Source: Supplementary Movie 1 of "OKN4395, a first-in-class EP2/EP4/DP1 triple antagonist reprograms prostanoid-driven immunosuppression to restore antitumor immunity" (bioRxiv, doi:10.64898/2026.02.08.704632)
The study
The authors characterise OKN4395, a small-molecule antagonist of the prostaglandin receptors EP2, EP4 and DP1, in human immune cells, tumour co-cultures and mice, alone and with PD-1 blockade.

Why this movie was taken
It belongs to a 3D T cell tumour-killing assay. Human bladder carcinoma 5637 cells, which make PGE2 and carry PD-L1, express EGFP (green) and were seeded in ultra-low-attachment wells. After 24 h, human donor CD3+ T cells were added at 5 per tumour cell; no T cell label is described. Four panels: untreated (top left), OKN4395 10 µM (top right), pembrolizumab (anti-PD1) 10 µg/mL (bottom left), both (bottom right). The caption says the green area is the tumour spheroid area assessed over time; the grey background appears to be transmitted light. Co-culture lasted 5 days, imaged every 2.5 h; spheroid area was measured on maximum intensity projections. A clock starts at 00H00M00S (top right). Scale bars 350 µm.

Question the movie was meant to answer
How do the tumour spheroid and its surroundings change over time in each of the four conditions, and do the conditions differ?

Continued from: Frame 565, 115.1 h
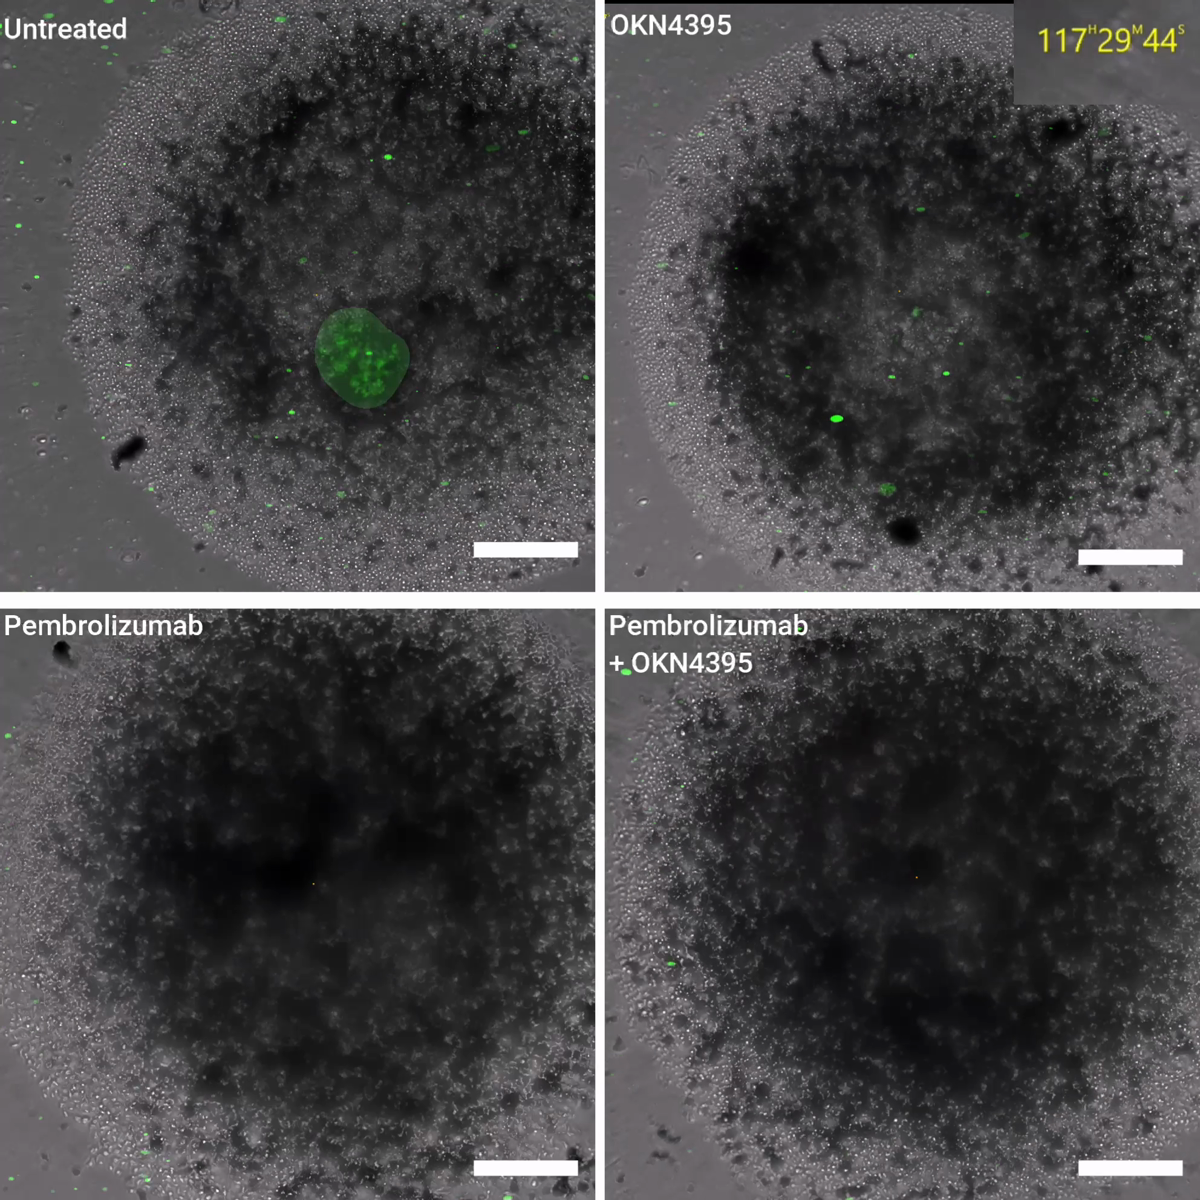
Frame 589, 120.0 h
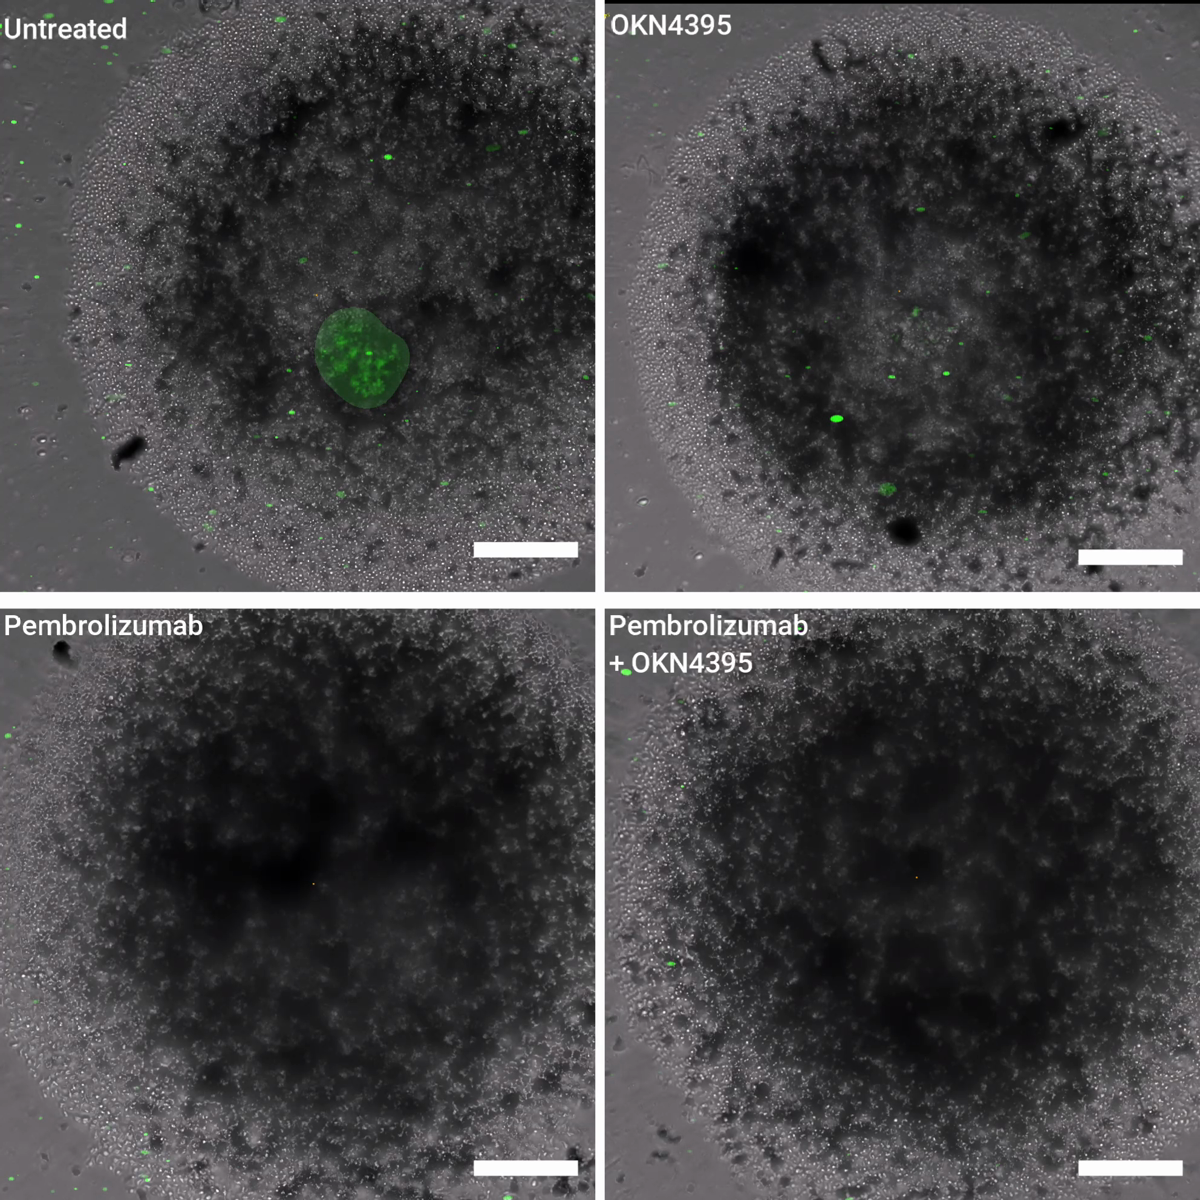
No further change in the tumours or T cells can be seen: every EGFP-positive object, bright tumour cell and T cell clump stays exactly in place after the clock disappears, so this is almost certainly the 117.5 h time point held to the end. The stillness cannot show that killing has stopped.

The untreated tumour therefore ends as a living-looking EGFP-positive body of about 350 by 290 µm, while no treated well keeps one. OKN4395 alone still holds a small EGFP-positive clump at the former tumour site, probably surviving tumour cells. The pembrolizumab and combination sheets are blurred, so small survivors there remain unresolved.

This pattern fits prostaglandin and PD-1 signalling each restraining T cells, with T cells slowly eroding tumour even when both brakes remain. However, no T cell-free wells are shown, so direct effects of OKN4395 on the tumour cells, or spontaneous tumour death, cannot be excluded from this movie.

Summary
EGFP-positive bladder tumour cells form one compact spheroid per well. T cells must contact and kill them, while PGE2 and PD-L1 are expected to restrain that attack. By 2.5 h a sheet of probable T cells surrounds every spheroid. The tumours persist through about the first day, a plausible lag for T cell activation.

Dark bodies then narrow in both OKN4395 wells from about 30 h. The combination loses its tumour EGFP area at about 45 h and stays dark at 50 h when focus improves. OKN4395 alone loses its measured area at 65 h and pembrolizumab at about 72.5 h. With OKN4395, however, EGFP-positive cells stay intermittently visible at the tumour site, and a faint, rearranging cluster is clear again from about 102.5 h to the end. The untreated tumour shrinks slowly but ends at 117.5 h as a body of about 350 by 290 µm with bright cells. Dark clumps, probably T cells with debris, spread in all wells. Blur and overlying cells make some EGFP changes uncertain.

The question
The movie answers this partly. The conditions clearly differ in these wells: only the untreated spheroid survives as a body, and loss of measured EGFP area runs combination, OKN4395, pembrolizumab. The 24.5 h frame shows four EGFP-positive tumours; the combination's apparent lead there is probably mostly blur. The 73.5 h frame shows an untreated body, a residual OKN4395 group and no EGFP body in either pembrolizumab well; 107.3 h shows the same outcome in better focus, with the OKN4395 residue reduced to a trace. The surroundings change from an even sheet to dark clumps everywhere.

With one well per condition and no T cell-free control, the movie cannot establish synergy, donor consistency or T cell dependence. Zero EGFP area does not prove complete killing: OKN4395 reached it while tumour cells were still visible.

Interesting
1. Spheroids shed a largely EGFP-negative dark shell, even untreated (by 65 h; pembrolizumab from 52.5 h). It may be T cells mixed with dead tumour cells, possibly limiting access to the core. Moderately sure it is EGFP-negative, unsure of its makeup. Test with labelled T cells, a death dye and sectioning.

2. Dark clumps fill the inner sheet while an outer rim stays dispersed and round in every well (73.5–120 h). Tumour antigen or cytokines might activate nearby T cells first, or the well's shape might pile cells centrally. The pattern is clear, its cause uncertain. Test with activation and division markers, and T cells without tumour.

3. A small EGFP-positive group outlasts measured tumour loss with OKN4395 (65–87.5 h, then 102.5–120 h). It may be tumour cells still protected by PD-1 signalling, or dying cells that keep EGFP. Its rearrangement sets it apart from the many loose EGFP-positive objects, which keep fixed places from the first day in all wells and are probably stuck cells or debris. Confident it is real, unsure it is alive or growing. Test with viability dyes, PD-L1 staining, longer imaging and regrowth after sorting.

